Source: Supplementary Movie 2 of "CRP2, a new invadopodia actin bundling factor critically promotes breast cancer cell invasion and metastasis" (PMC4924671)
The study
The authors ask what CRP2 (cysteine-rich protein 2) does in breast cancer cells, using cell lines and mouse models, and test with purified proteins whether it acts directly on actin filaments.

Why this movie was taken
It is part of the purified-protein tests; no cells are present. Actin (1 µM, a 3:1 mix of unlabelled and Alexa Fluor 488-labelled actin) polymerizes together with 3 µM recombinant CRP2 in a perfusion chamber coated with NEM-myosin. It is filmed in real time by TIRF microscopy, which shows fluorescence close to the glass. The grey signal is labelled actin; CRP2 itself is not labelled. Single panel, one image every 5 s, printed clock from 0 to 540 s. No scale bar is visible. According to the matching figure legend, green and red arrowheads mark fast-growing (barbed) filament ends elongating toward the left and right, respectively.

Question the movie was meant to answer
How do actin filaments grow, and how do they become arranged relative to one another, when CRP2 is present?

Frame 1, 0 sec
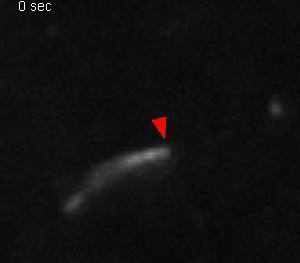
Purified actin is assembling here without cells: ATP-bound monomers add to filament ends, much faster at the barbed end than at the pointed end. At 1 µM, actin lies well above the barbed-end critical concentration known from other work (about 0.1 µM), so free barbed ends should elongate steadily, at roughly ten subunits per second if CRP2 leaves them alone. NEM-myosin, inactivated as a motor, tethers filaments to the glass, while untethered stretches can still swing and bend. CRP2, present in threefold molar excess but invisible, has two LIM domains; if it binds filament sides and links them, neighbouring filaments should align and stay together. The experiment asks whether they do, with which polarities, and whether their ends keep growing.

At the start, one short, gently curved actin structure dominates, its barbed end marked as growing rightward. Its middle is fainter and more diffuse than its ends, so that stretch is probably loosely held, fluctuating or lifting out of the thin illuminated layer. The stronger signal toward the barbed end could mean closer contact with the glass or a second overlapping filament; one frame cannot distinguish these. A separate small actin spot may be a newly nucleated filament or an aggregate. Growth and bundling cannot be judged yet.

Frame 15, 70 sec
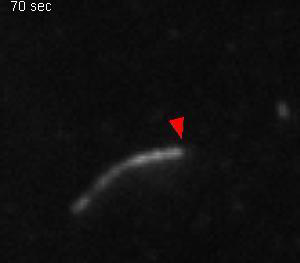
The actin filament's barbed end is paused for most of this interval and begins to elongate only at the end of it. Relative to the isolated actin spot, which shows the whole field drifting the same way, the marked end does not advance from 5 to 55 s; between 55 and 70 s it then gains a little under a tenth of the filament's length, and the first new stretch is dim. Free-end growth at 1 µM should be steady in between pauses, but barbed-end pauses also occur on filaments tethered by NEM-myosin or other side-binders alone (PMC4375888), so this one need not be caused by CRP2.

The pointed-end side swings freely. It flicks to the opposite side of the axis at 25 s, is back near straight by 35 s, flutters as a blurred fan, and lies bent to its original side at 70 s. This irregular bending, pivoting near the barbed end, fits thermal motion of an untethered stretch, with NEM-myosin probably holding the barbed-end segment. The middle is sharp at 70 s, so its earlier faintness was largely movement or lift-off.

The barbed-end segment stays brighter throughout the swings, compatible with tethering or with an overlapped filament. A faint haze beside it may be actin hovering near the glass, but no second filament visibly joins.

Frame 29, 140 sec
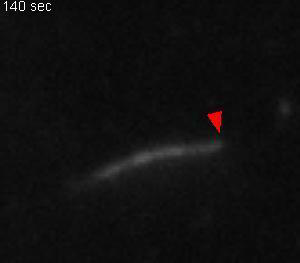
The actin filament now elongates clearly, and only at its marked barbed end. Between 70 and about 110 s that end gains roughly a quarter of the filament's length, while the isolated actin spot barely drifts, then it adds almost nothing by 140 s. The pointed-end arm, when bent the same way at 70 and 115 s, has about the same length; it swings until about 125 s, then lies along the filament's axis from about 135 s. Growth is therefore a run between two pauses, which argues against steady slowing by CRP2. In other TIRF work, barbed-end pauses have been ascribed to surface contact or light-damaged labelled subunits (PMC4375888); either is only a possibility here.

The newly added actin is only about two thirds as bright as the stretch behind it, and the boundary stays where the barbed end sat before this run of growth began. Even when the new tip lies sharp at 115 s, this step remains, which favours two overlapped filaments, possibly linked by CRP2, with one growing beyond the other. Tighter tethering remains an alternative. Both spot and filament fade by 140 s, pointing to focus or bleaching rather than actin loss.

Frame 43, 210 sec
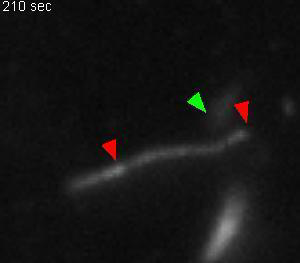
A second actin filament is now growing along the first with the same polarity: a parallel bundle of two filaments. By 160-165 s the pointed-end region has brightened, and its front, marked as a second rightward barbed end, advances steadily, roughly doubling the bright stretch by 210 s while its rear stays put. The continuous underlying filament and moving front fit added actin better than closer surface contact. CRP2 probably links the pair without blocking growth. The arm had already stopped swinging before this brightening, so it was probably held by a surface tether rather than stiffened by its partner. Whether the second filament landed or nucleated there is unresolved.

The original barbed end resumed growth at about 145 s, adding roughly 15% of the filament's length by 165 s, then nearly stopped. The new stretch leaves the axis at an angle, so the filament now carries a kink that persists, probably pinned by NEM-myosin. The older brightness step does not advance; if it marks an overlapped filament, that filament's barbed end is not growing.

At 210 s a bright, blurred actin rod appears, too suddenly to have grown there; it probably diffused in, perhaps already bundled. Fainter actin, marked as having a leftward barbed end, hovers by the original tip but has not visibly joined.

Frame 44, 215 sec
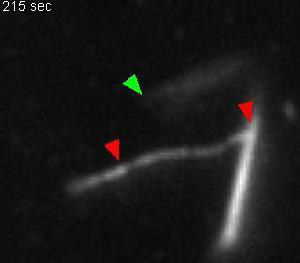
A preformed actin bundle has drifted into the original filament's barbed-end region. Within 5 s the rod moves as a unit, bringing its far end into view, and sharpens as it settles closer to the glass. Growth cannot produce this: about ten subunits per second adds only some 0.13 µm in that time. Its straightness and signal, several times that of the thin filament, support my earlier guess that it holds multiple filaments, probably linked by CRP2. It meets the first filament at a steep angle, so this is contact or overlap, not yet alignment or proven crosslinking.

The fainter actin with the leftward barbed end now extends back above the original filament, still blurred and therefore off the surface. Its end has shifted much too far for elongation, so it swung or settled; it may be a thin extension of the incoming bundle. If it zips onto the first filament, the pairing would be antiparallel. The second rightward barbed end advances only slightly.

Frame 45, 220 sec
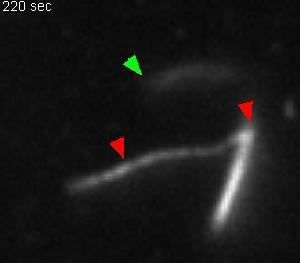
The incoming actin bundle now pivots about its contact with the first filament's barbed-end region instead of drifting past. Over 5 s its free end swings several degrees toward that filament while the contact and the isolated actin spot stay put, so stage drift is not the cause. A held point with a mobile far end suggests attachment, by CRP2 or by NEM-myosin on the glass. The bundle remains straight and steeply angled, so the two are not yet aligned. Its visible length shortens on both sides of the contact, most likely because parts tilt out of the illuminated layer; depolymerization would be far too slow.

The fainter actin with the leftward barbed end now bows into an arc that curves down toward the contact, strengthening the idea that it is a thin extension of the bundle. Its bending beside the rigid rod fits fewer filaments, since crosslinking stiffens bundles. The second rightward barbed end is marked slightly farther along, a step too small to measure a growth rate.

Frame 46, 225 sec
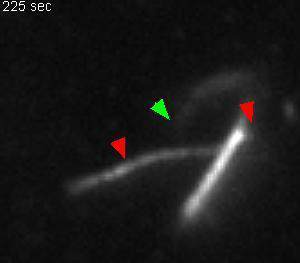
The incoming actin bundle keeps pivoting at the first filament's barbed-end region and is closing toward it. Its free end swings another 15° or so in 5 s while its attached end shifts only slightly and its length and straightness hold, so this is rigid rotation driven by thermal motion about a flexible attachment. The persistent one-way turn over two intervals could be early zippering by CRP2 crosslinks, but diffusion alone could do the same.

The upturned tip of the first filament no longer shows separately, and the bundle's attached end has brightened. The tip may now lie along the bundle, although closer contact with the glass would also brighten it.

The fainter, leftward-barbed actin curls more tightly and its end sweeps down toward the first filament, far too fast for growth. A faint stub above the bundle points toward this arc, supporting continuity between them. It remains off the surface and unpaired, so antiparallel bundling is still not shown. The second rightward barbed end shows no measurable advance.

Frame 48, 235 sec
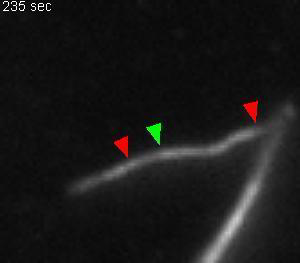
The fainter actin with the leftward barbed end has now zipped onto the first filament, giving the first antiparallel pairing. Still a loose, straightened arc off the surface at 230 s, it lies along the filament by 235 s, with its marked barbed end well back from the first filament's. The overlap between these two ends has brightened and follows the same kink. Such close side-by-side alignment over a long stretch, formed within 5 s, fits thermal swinging captured by successive CRP2 crosslinks; growth is far too slow. CRP2's part is inferred, since NEM-myosin or crowding could also help hold the pair.

The thick bundle first swung away from the filament, then bent and moved off it, so its earlier closing turn was not zippering and its contact did not last. Beyond the first filament's barbed end, paired actin meets the bundle's thin, dim neck, strengthening the idea that the antiparallel strand extends from the bundle.

The second rightward barbed end advances only slightly, now approaching the leftward one.

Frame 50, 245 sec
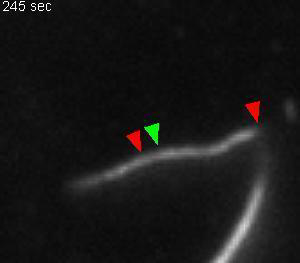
The two opposed barbed ends are closing on each other along the same filament, so antiparallel pairing has not stopped growth. The dim stretch of single filament between them halves in 10 s. Nearly all of that comes from the second rightward barbed end, mostly in the last 5 s, while the leftward and original barbed ends advance by amounts too small to measure. The ends sit on subtle brightness steps, so the apparent burst is uncertain, but the narrowing gap supports real elongation. CRP2 crosslinks, if they hold the pair, leave that end open to monomers.

The antiparallel overlap keeps its kinked path, while the pointed-end arm still flexes, so tethering is uneven.

The thick bundle swings outward, then partly back, and its dim neck now arches into the original barbed-end region. This strengthens the case that the antiparallel strand extends from the bundle, with a flexible few-filament link acting as a hinge. A spot that overlapped the neck stays behind, so it is probably separate surface-bound actin.

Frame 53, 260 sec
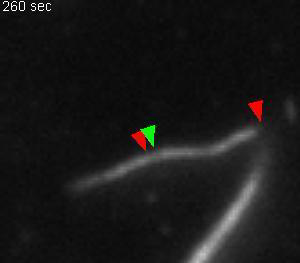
The two opposed barbed ends keep elongating toward each other along the shared filament, and their remaining gap has roughly halved again in 15 s. This time both contribute about equally: the second rightward end advances mainly by 250 s and then holds, while the leftward end gains most of its length afterward. This is the first measurable growth of the leftward end since it zipped on, so antiparallel pairing leaves that end open to monomers too. The steps are small and the marked ends lie on faint brightness changes, so the pauses are less certain than the closing gap. The original barbed end creeps forward only slightly.

The antiparallel pair keeps its kinked path even as the thick bundle swings in, out and in again. The dim neck still leads from the bundle to the original barbed end, supporting a lasting flexible connection. CRP2 crosslinks probably hold the pair together, perhaps with NEM-myosin pinning it to the glass. A second small actin spot appears between the filament and the thick bundle by 250 s and stays put, so actin has probably settled or nucleated on the glass there.

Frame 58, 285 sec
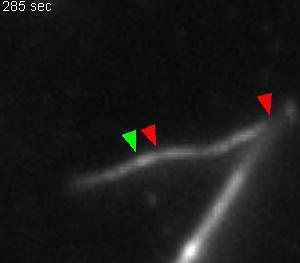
The two opposed barbed ends have now passed each other on the shared filament, so antiparallel neighbours can grow side by side without blocking one another. They cross by 265 s, and a short, brighter stretch then builds up between them. That is what three overlapping filaments would give: the original, the parallel second one and the antiparallel one. This extra brightness makes the earlier, fainter end positions more believable. CRP2 crosslinks probably hold the three together while leaving barbed ends accessible.

The ends behave differently after crossing. The leftward end jumps by 265 s, faster than the quickest sustained growth seen earlier, so a loose tip zipping down or uncertain marking probably contributes; it then nearly stops. The second rightward end keeps creeping forward, in uneven steps. The original barbed end also gains a little, but its tip now blends with the thick bundle's neck.

The bundle keeps swinging on that neck. A much brighter segment enters view along it, possibly more filaments or closer contact with the glass.

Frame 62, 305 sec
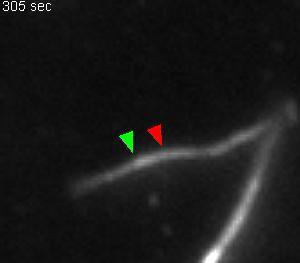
The second rightward and the leftward barbed ends keep growing away from each other, so the opposed filaments overlap over a longer stretch. That overlap lengthens by about half in 20 s. Both ends contribute comparably, the leftward end mostly by 295 s and the second rightward end mostly in the last 5 s, though such steps are near the limit of what the marked ends can show. The leftward end had therefore paused rather than stopped. The overlap stays brighter than the arm behind it, as expected for three filaments there, probably held by CRP2 crosslinks that leave barbed ends open. The free pointed-end arm flexes without visibly lengthening, consistent with slow pointed-end growth.

The original barbed end creeps forward until 300 s, then loses its marker where it merges with the bundle's neck; this does not show that it stopped.

The thick bundle alternates between nearly straight and bowed outward, and is most curved and sharply focused at 305 s, while its neck stays attached. It is therefore flexible as well as hinged, and its swings remain thermal in character. The kinked pair barely responds, suggesting firmer NEM-myosin tethering.

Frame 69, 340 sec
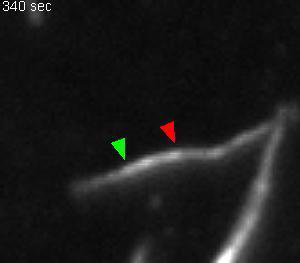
The opposed barbed ends keep growing away from each other within one bundle, lengthening their antiparallel overlap by about three quarters in 35 s while the isolated actin spot hardly moves. The second rightward end adds more, advancing in small steps until 330 s and then pausing. The leftward end stays put until about 315-320 s, gains most of its length by 330 s, and adds a little by 340 s. Their pauses do not coincide, so a shared fall in monomer supply is unlikely; local surface contacts or uncertain marking fit better. The brighter stretch extends with both ends, strengthening the three-filament reading. CRP2 probably crosslinks these filaments along their sides, leaving both barbed ends open. The pointed-end arm does not visibly lengthen.

The thick bundle swings outward at its far end, yet its neck stays joined to the kinked pair, so the hinge has now lasted over 100 s. Another blurred actin rod appears at 340 s, too abruptly for growth; it probably diffused in and has touched nothing yet.

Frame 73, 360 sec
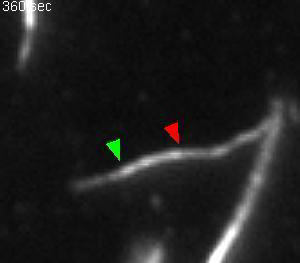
The opposed barbed ends keep adding actin in the antiparallel bundle, but slowly. Their overlap lengthens by about a fifth in 20 s while nearby surface-bound actin stays put. Each end contributes roughly half, mostly by 345 s, and then both gain little. This time their pauses coincide, which weakens my argument for purely local pauses; marking error or a shared effect is possible, but such small steps cannot decide. Both overlap boundaries still move outward, so CRP2 probably keeps crosslinking newly added actin without sealing the barbed ends. The pointed-end arm sways slightly but does not lengthen.

The thick bundle bows outward, then straightens and swings back by 360 s. A bright knot on it shifts toward the neck, so it also moves lengthwise, and the still-joined neck gives as a soft hinge.

Another bright actin rod, tapering in steps, comes into view near the pointed-end side by 360 s. Faint, blurred actin had lingered at that edge of the field through the interval, so a preformed bundle with fewer filaments at its end has probably slid or swung in, far faster than growth could. It has not touched the tracked bundle. A blurred bundle also hovers between the tracked and hinged bundles, still off the glass.

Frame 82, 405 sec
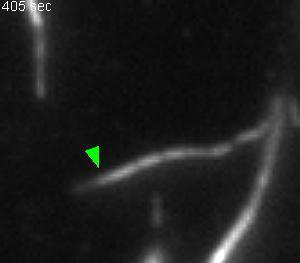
The leftward barbed end elongates over the whole interval and speeds up. It covers nearly half of the remaining single-filament arm, mostly after 380 s and fastest from 390 to 405 s. The arm's far tip barely moves, so this is added actin, not sliding. Growth this late argues against monomer depletion or a CRP2 cap, and the new actin stays aligned, so CRP2 crosslinking probably keeps pace. The second rightward barbed end advances slightly by 370 s, then loses its marker as its brightness step fades, which does not show that it stopped.

The tracked bundle is thinning locally at its kink. Actin signal there, weakening since about 310 s, falls below half that of the stretches on either side by 405 s while the rest stays continuous. One or more filaments have probably broken or separated at the bend, although a short stretch lifting off the glass would look similar.

The small actin spot that appeared at 250 s, between the tracked and hinged bundles, becomes a short rod between 390 and 400 s, too fast for growth. A filament probably settled there, perhaps the thin tip of the blurred bundle lined up beyond it.

The hinged thick bundle bows outward. The bundle near the pointed-end side swings, and its thin extension lengthens, by growth or settling, without touching the tracked bundle.

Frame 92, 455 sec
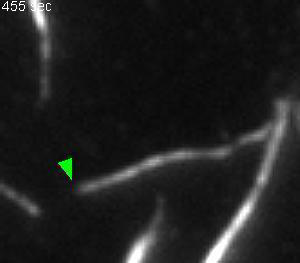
The leftward barbed end elongates along the rest of the original filament and reaches its pointed end, so antiparallel actin now covers the whole single-filament arm. After a pause until 415 s, it advances fairly steadily until about 445 s and erases the dim stretch ahead of it. The arm's far tip stays nearly fixed, receding only slightly, so loss of the arm explains little; the slight retreat may be lift-off. By 455 s the marker sits just past the visible tip, so growth beyond the original filament is not shown. CRP2 crosslinks probably kept new actin aligned without capping this end. The thinned stretch at the kink remains below half to about half as bright as its neighbours, yet the parts on either side keep their line, so whatever gave way there has not let the bundle come apart.

The short rod between the tracked and hinged bundles now curves continuously into the sharpened thick bundle, supporting my guess that it is that bundle's thin tip. The bundle swings while this tip stays put, so NEM-myosin probably pins it there. Another actin rod settles beyond the pointed end by 455 s, after a blurred haze, without touching. The hinged bundle straightens, still joined at its neck.

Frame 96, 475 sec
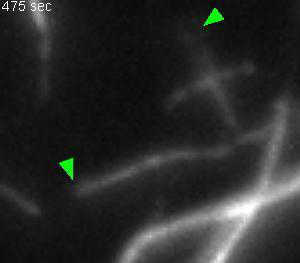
Growth of the tracked antiparallel bundle is no longer measurable: its far tip dips and returns by 470 s, so the leftward end has neither clearly grown beyond the original filament nor retreated. The activity is now capture of actin from solution. A blurred filament near the glass by 465 s swings about one end, then stays put from 470 to 475 s. A second crosses it by 470 s, its marked leftward barbed end free and its opposite end beside the thinned stretch at the bundle's kink. The free end swings while the other stays there, suggesting a local attachment, through CRP2 or NEM-myosin, but no alignment yet.

By 475 s, a thick bundle lies across the hinged one. Its far part curves down to where the bundle with the pinned thin tip stood, between the tracked and hinged bundles, and that tip still projects from its side. That bundle may have swung up across the hinged one, or a separate one may have come down onto both; growth cannot act this fast. Their bright crossing shows overlap, not proven crosslinking. The dimmer, blurred surroundings fit a focus change, not actin loss.

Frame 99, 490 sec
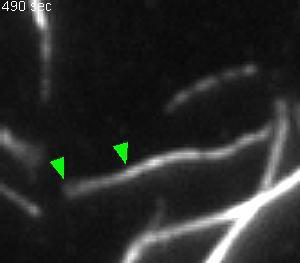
Another actin filament has zipped onto the tracked bundle, a second capture by swinging after the one near 235 s. Held beside the kink, this filament sweeps toward the bundle at 480 and 485 s and lies along it by 490 s. The distance from its held end to its marked barbed end barely changes, so this is rotation, not growth. The bundle brightens up to that barbed end but not beyond it, supporting true overlap. It also brightens on the hinge side of the kink, and the thinned stretch recovers from under half to about two thirds of its neighbours' signal, so the newcomer may span the weak point and splice the two sides together. Its barbed end points leftward, parallel to the earlier leftward filament. Thermal swinging, locked in by CRP2 crosslinks, is the likely mechanism. The crossing filament stays behind, so crossing alone did not join the two.

The earlier leftward barbed end advances after 480 s by roughly a twentieth of the bundle's length while nearby actin stays put. It has probably now grown beyond the original filament's pointed end, although settling of a lifted tip could contribute.

The thick bundles share a short, bright merged stretch and stay together, which suggests limited crosslinking rather than passing overlap. Another blurred bundle drifts in near the pointed-end side.

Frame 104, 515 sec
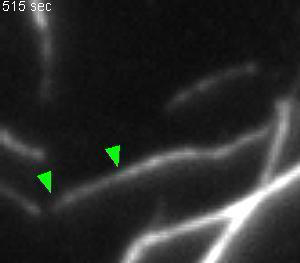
The two parallel leftward barbed ends keep elongating within the tracked bundle, so capturing the newest filament has sealed neither end. The leading end gains roughly 8-9% of the bundle's length in 25 s and the captured filament's end about half as much, while the separate filament above the kink stays almost still. The leading tip advances through 500 s, swings aside by 505 s, straightening this stretch, and lengthens again by 515 s. The distance along the bundle from a fixed point to the tip increases throughout, so rotation alone cannot explain the gain. This strengthens the case that the leading filament has outgrown the original pointed end; its swinging suggests an untethered overhang. CRP2 probably links the overlapping filaments behind it.

The blurred bundle near the pointed-end side sharpens by 495 s as it settles, then holds still without touching. The thick bundles remain joined, and their fork keeps its shape from 490 s, so they hold their short shared stretch without visibly zipping further.

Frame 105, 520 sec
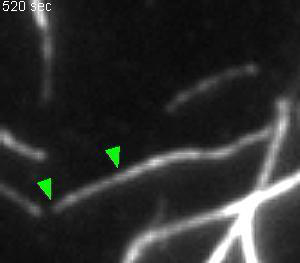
Another thick actin bundle now joins the shared stretch of the thick bundles, turning their two-armed fork into a three-armed one. The new arm appears within 5 s, about as bright as its neighbours along its visible length, so polymerization cannot have built it. No actin is visible where it now lies at 515 s beyond the even glow around the thick bundles, so a preformed bundle has probably swung or dropped in from beyond the illuminated layer. It merges with the older lower arm over a short stretch before both meet the junction, and that arm shifts slightly toward it, as two thick bundles would if they partly adhered side by side. Splaying of the existing arm is possible, and saturated signal prevents comparing filament numbers. CRP2 crosslinking could hold this contact, but one frame cannot distinguish it from overlap.

In the tracked bundle, neither leftward barbed end grows measurably; the lower marker on the leading end reflects at most a slight swing. Actin is sharper and brighter across the field, consistent with refocusing rather than new assembly.

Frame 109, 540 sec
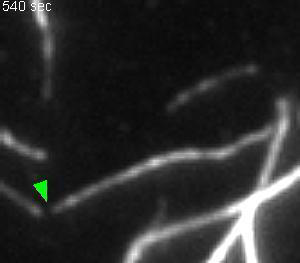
The actin network is now almost static, with filaments and bundles held in place while growth falls below what 20 s can resolve. The leading leftward barbed end gains at most 1-2% of the tracked bundle's length, and the captured filament's end shows no advance before its marker disappears at 540 s. Given the earlier pauses, this need not mean capping or monomer depletion. The leading tip now lies close to another actin end without visibly joining it. The stretch at the kink stays dimmer than its neighbours, though no longer as thin as before the second filament was captured.

The three-armed junction of thick bundles keeps its layout for 20 s, so the newest arm was not a brief passing contact. Persistence favours CRP2 crosslinking, but NEM-myosin tethering could also hold it. The thin pinned tip still projects from the curved arm, so it has not folded into the bundle. The dimming at 530 s reverses, so it reflects defocus rather than actin loss.

Overall, the movie shows parallel and antiparallel bundles whose barbed ends can keep growing. Other work reports that CRP2 crosslinks actin filaments into stable bundles (PMC6033879), but without a CRP2-free comparison here its causal role in this movie remains inferred.

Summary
Purified actin assembled into a sparse network of bundles through filament growth, capture and the settling of preformed bundles. One filament dominated at 0 s. Its barbed end paused until about 55 s, elongated clearly to about 110 s, paused, and grew again from 145 to 165 s, leaving a lasting kink; its pointed-end side swung thermally until about 125 s. By 160-210 s a second filament was growing along it with the same polarity. A preformed bundle arrived at 210 s, and by 235 s an opposite-polarity filament, probably its thin extension, had zipped onto the first. The opposed barbed ends approached, passed each other by 265 s and kept growing, lengthening their overlap. From about 310 s the tracked bundle thinned locally at its kink. The leftward end reached the original pointed end by 455 s and probably outgrew it by 490-515 s. By 490 s another filament had zipped on beside the kink and the thin stretch partly refilled. Thick bundles met from 475 s, forming a three-armed junction by 520 s that persisted to 540 s. CRP2 probably crosslinks filament sides and leaves barbed ends open; NEM-myosin probably pins parts to the glass.

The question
The movie answers partly. With CRP2 present, filaments elongate at marked barbed ends, with pauses, and lie side by side in both parallel (160-210 s) and antiparallel (235 s onward) arrangements. Growth continues inside bundles: opposed ends pass by 265 s, their overlap lengthens at 285-340 s, and one end runs along the remaining arm at 380-455 s. Filaments join by growing alongside a neighbour, by zippering (230-235 and 480-490 s), and possibly through bundle contacts. Polarity rests on the authors' arrowheads, some placed on faint brightness steps. Without a CRP2-free control, labelled CRP2 or a scale bar, the movie cannot prove that CRP2 causes bundling or leaves growth rate unchanged.

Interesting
Barbed ends pause and restart, and the leftward end speeds up at 390-405 s. This could reflect surface contact, photodamage or transient CRP2 interference; occasional barbed-end pauses also occur with other tethers and no CRP2 (PMC4375888). I am fairly sure growth is uneven, but unsure of the cause. Kymographs across CRP2 doses, light levels and NEM-myosin densities, including no CRP2, would separate these.

The kink forms at about 145-165 s in the original filament's newest stretch, before any antiparallel partner, and later filaments follow it even while the attached thick bundle swings. Surface tethers therefore probably set it. Signal at the kink falls below half that of its neighbours by about 405 s and partly recovers when a filament is captured there at 490 s. Partial breakage followed by splicing would explain this, but local lift-off could too. The thinning is clear; the mechanism is not. Two-colour filaments, varied tether density and lower light would test it.

Loose filaments zip into alignment, whereas thick bundles share only short stretches from 475 s, with no visible further zipping. Stiffness may limit zippering, favouring networks of branched bundles; for fascin, stable connections between bundles form over a narrow range of acute angles (PMC9479110). This is moderately supported here, since tethering could also block alignment. Two-colour bundles of known filament number, mixed with labelled CRP2 on passivated glass, would show whether crosslinks form at junctions and how thickness matters.

